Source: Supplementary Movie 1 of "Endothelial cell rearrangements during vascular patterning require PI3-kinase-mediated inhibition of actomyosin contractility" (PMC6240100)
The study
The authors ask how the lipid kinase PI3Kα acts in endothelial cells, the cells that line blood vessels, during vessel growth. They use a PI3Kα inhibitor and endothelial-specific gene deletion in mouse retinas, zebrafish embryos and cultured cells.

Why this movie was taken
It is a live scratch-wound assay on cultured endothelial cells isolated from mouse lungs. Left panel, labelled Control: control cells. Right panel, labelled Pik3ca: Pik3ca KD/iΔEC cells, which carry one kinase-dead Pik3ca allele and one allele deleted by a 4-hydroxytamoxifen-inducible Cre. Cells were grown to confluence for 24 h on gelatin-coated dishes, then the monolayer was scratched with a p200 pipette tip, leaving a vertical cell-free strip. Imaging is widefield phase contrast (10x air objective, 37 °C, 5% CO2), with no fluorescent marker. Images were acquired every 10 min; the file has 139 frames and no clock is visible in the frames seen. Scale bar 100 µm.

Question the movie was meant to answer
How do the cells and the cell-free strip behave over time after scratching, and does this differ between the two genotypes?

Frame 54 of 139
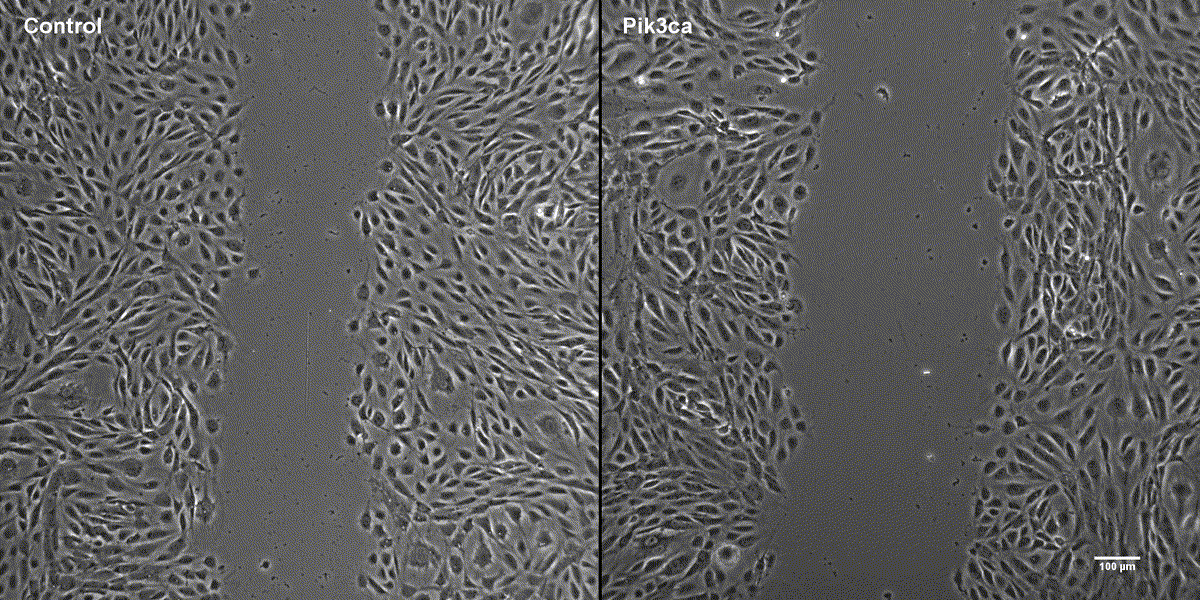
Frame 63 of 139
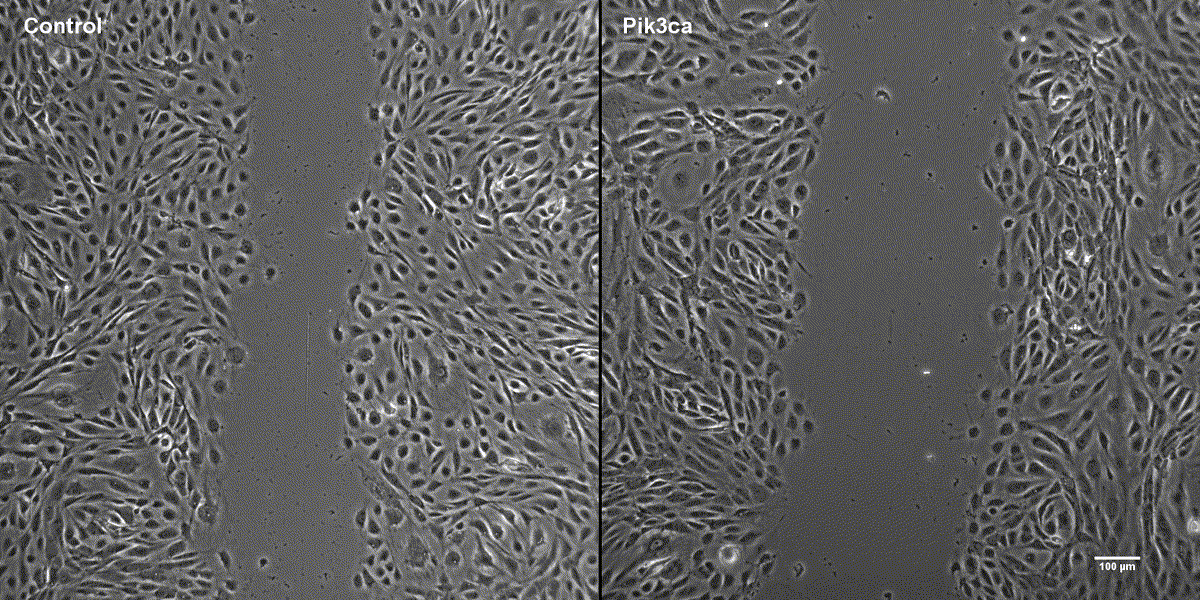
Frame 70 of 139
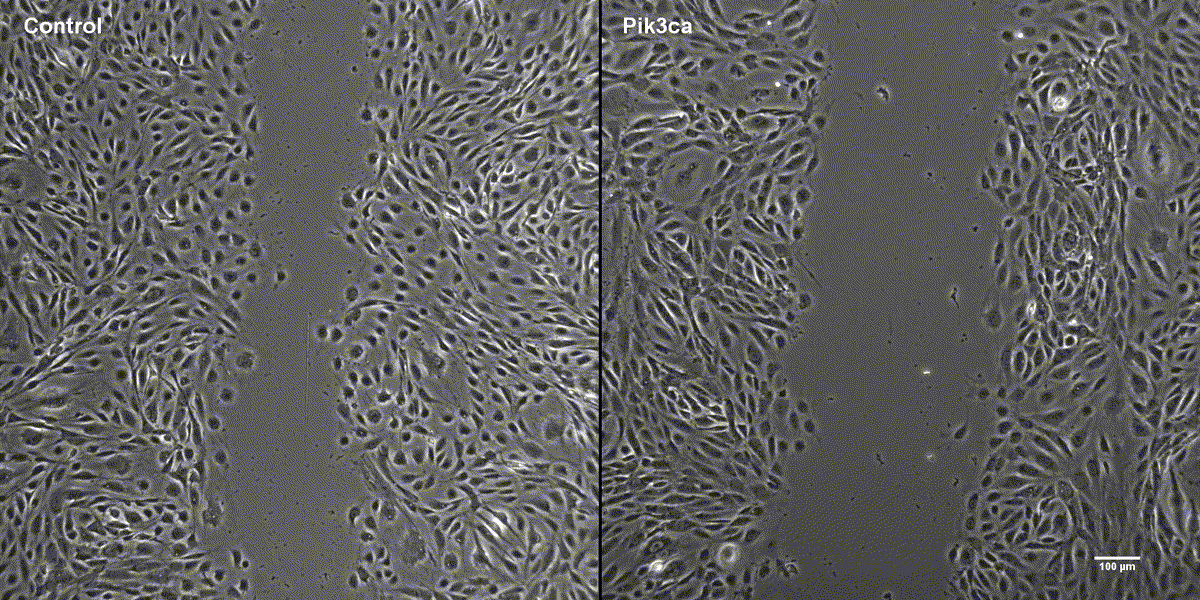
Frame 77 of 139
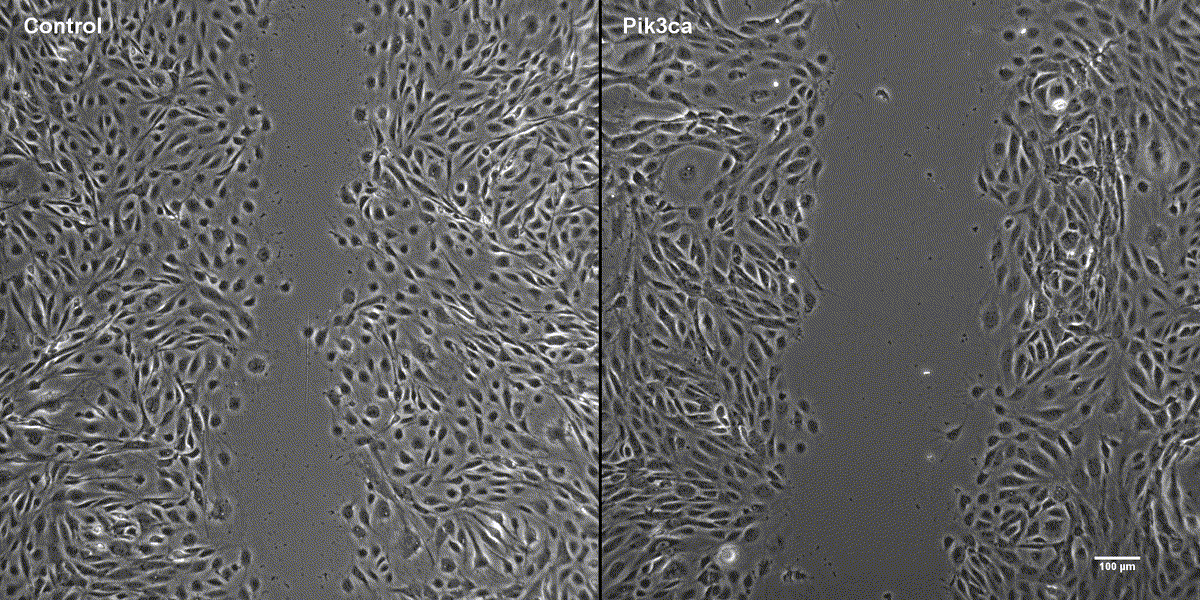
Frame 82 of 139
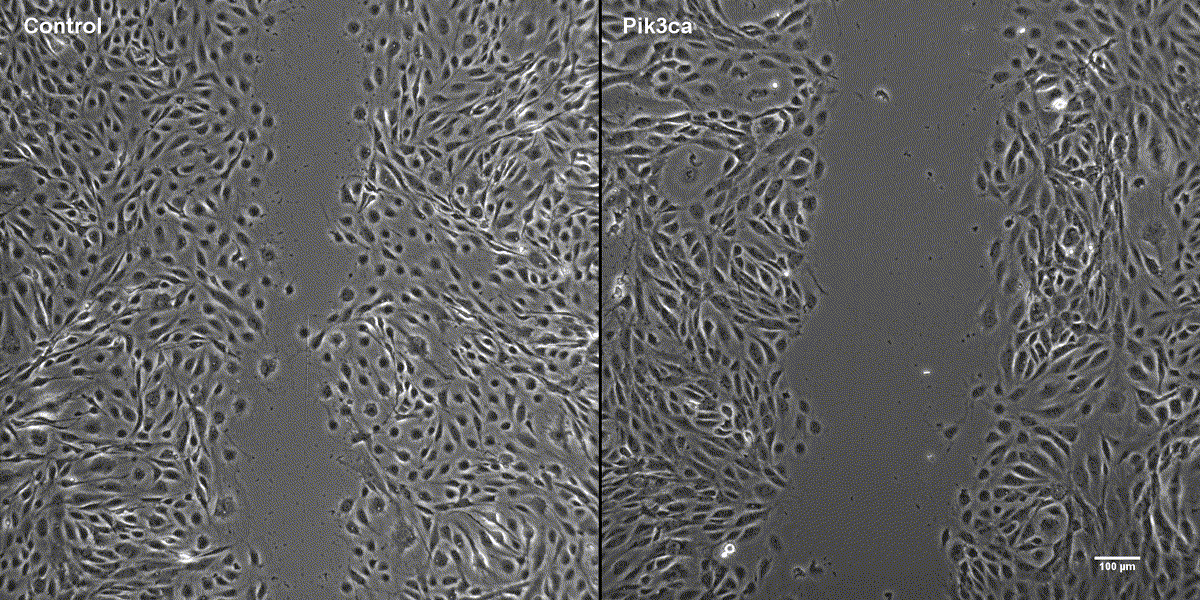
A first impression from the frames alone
A spindle-to-flat spreading transition moves back from the control edge as closure accelerates, and stays shallow or absent in the mutant. Seen: control cells start as packed, slender cells with phase-bright outlines. From about frame 44 to 63 the cells behind the right border become shorter, flatter and more widely spaced, with dark nuclear regions standing apart, and this state later occupies much of the central field. The earlier measured acceleration (about 13 to 25 µm/h) falls in this period. Mutant cells behind the margin mostly stay elongated and phase-bright, with loose cells limited to a thin border fringe. Inference: the missing acceleration may be a failure of a tissue-scale thinning (unjamming) wave rather than only slower crawling of border cells. PI3Kα could permit cells to flatten by limiting contractility or loosening junctions. Lower mutant starting density is a rival explanation, although a sparser sheet might be expected to flatten more easily.

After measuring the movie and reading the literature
Wounded vessel-cell sheet loosens rearward; PI3Kα mutant barely does
In one filmed scratch, control vessel-lining cells near the wound changed from slender to rounder and more spread out, with cells farther back following weakly and later, while in the one filmed PI3Kα-mutant sheet this change was weak and limited mainly to the border; slower closure alone may explain much of the difference.

This movie has one field per genotype, and the second scratch movie could not be opened, so nothing here is replicated. The shape difference also mostly fails to separate when the two sheets are compared at equal border advance. Those limits come first.

Within these two fields the first reader saw correctly. Control cells close to the scratch changed from slender and phase-bright to shorter and more spaced. Between frames 25-37 and 83-93, phase-dark bodies within 100 µm of the edge became rounder in 12 of 12 control tiles, 10 of them clearly. Mutant tiles fell in 9 of 12, only 3 clearly. Both sheets had first become more slender, so part of the control change is a return, particularly beyond 100 µm. There is no drift or repeated frame. A contrast rise occurs in both panels, yet only the control changes strongly.

The change is edge-first. By frames 47-53 the near zone had changed and cells beyond 225 µm had not; these followed at 55-69. The order holds in 9 of 12 control tiles and 4 of 12 mutant tiles, but band half-times overlap, so a clean front is not shown. Control density fell 22% at 50-150 µm and not at all beyond 300 µm; the mutant near zone fell 4%. Inward flow reached deeper rows progressively later, and in the mutant later still or not at all.

The ordinary explanation is recruitment and spreading behind an advancing border, known in other sheets. Density alone does not explain the genotype gap: at equal local density the sheets start alike and later differ. Slower advance may explain much of it. At 20-40 µm advance there is no gap; later gaps are small, and only some intervals exclude zero.

Cause is untested. Speed and shape change coincide, and the mutant later speeds up without rounding behind its edge. 'Unjamming' is unsupported: outlines and neighbour exchange were not measured, and epithelial unjamming is described as elongation. The contractility idea is the source paper's own, shown in fixed cells and retinas, not in this wound.

The paper plots closure and tracks only. The nearest opened work describes depth-ordered spreading in HGF-treated tumour-cell wounds, and p110α effects on follower shape in lens wounds. I rate this a new case of a known kind. Replicate fields, matched for density and border advance, with junction labels and myosin inhibition, would decide it.

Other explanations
1. Spreading is simply the result of faster closure: about 50% as the main cause of the genotype gap. For: most advance-matched CIs include zero; no gap at 20-40 µm advance; speed and shape change together. Against: the baseline-corrected gap at 50-150 µm and the density-matched gap.
2. Different starting state or field: about 35% contribution. The mutant sheet is sparser (688 against 922 bodies), with large flat cells and a dense overlapped strip on the right. Against: density-standardised AR was equal at the start.
3. Focus, contrast or culture-wide change: about 10% for the near-edge effect, about 35% for the far-field part. For: far contrast rose in both panels near frames 45-60, and far AR fell in 9 of 12 tiles in both genotypes. Against: near-edge change is earlier and larger in control, with little shape change in the mutant.
4. Nuclei segmented rather than whole bodies: likely part of the signal, as thin cytoplasm turns grey. It still reports flattening, but AR is not outline AR.
5. Unjamming in the strict sense: about 10%. Outlines and neighbour exchange unmeasured; epithelial unjamming is described as elongation (PMC7542457 abstract), the opposite direction.
6. Division: bodies rise 922->1250 in control, so it may add cells, but near-edge density falls.

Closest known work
Nearest opened: PMC3435317 (passages), HGF-treated adenocarcinoma scratch wounds: front cells faster and more spread, distant cells later accelerate and spread; sparse regions faster. Same: depth- and time-ordered spreading. Differs: tumour cells, Met activation, spreading with elongation, no PI3Kα loss.
PMC9658457 (passages): p110α inhibition in wounded lens epithelium impairs collective migration and follower shape and actomyosin change. Differs: epithelium, inhibitor; p110α there promotes basal stress fibres.
PMC4109844 (passages): backward waves of acceleration and stretching. PMC5990758 (passages): sheets dilute towards the front; speed follows density; backward waves.
Not openable: PMC3056603 ('White wave' of scratch healing, cells mobilising back from the edge, myosin-II dependent, known only from its citation; possibly the closest); PMC2600767 (endothelial sheet migration, title only).
Abstract only: PMC7542457, PMC7591531.
Left as new: depth-resolved shape and density in an endothelial PI3Kα-deficient scratch, one field per genotype.

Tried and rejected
My earlier statement that control cells are rounder at every matched advance was too strong: with CIs most comparisons include zero. Bright-halo fraction and LoG density kymographs were uninformative; texture coherence agreed with AR. First segmentation gave no output and was rewritten. Band half-time and ramp fits did not resolve a front. Literature searches found no endothelial PI3Kα scratch shape wave.

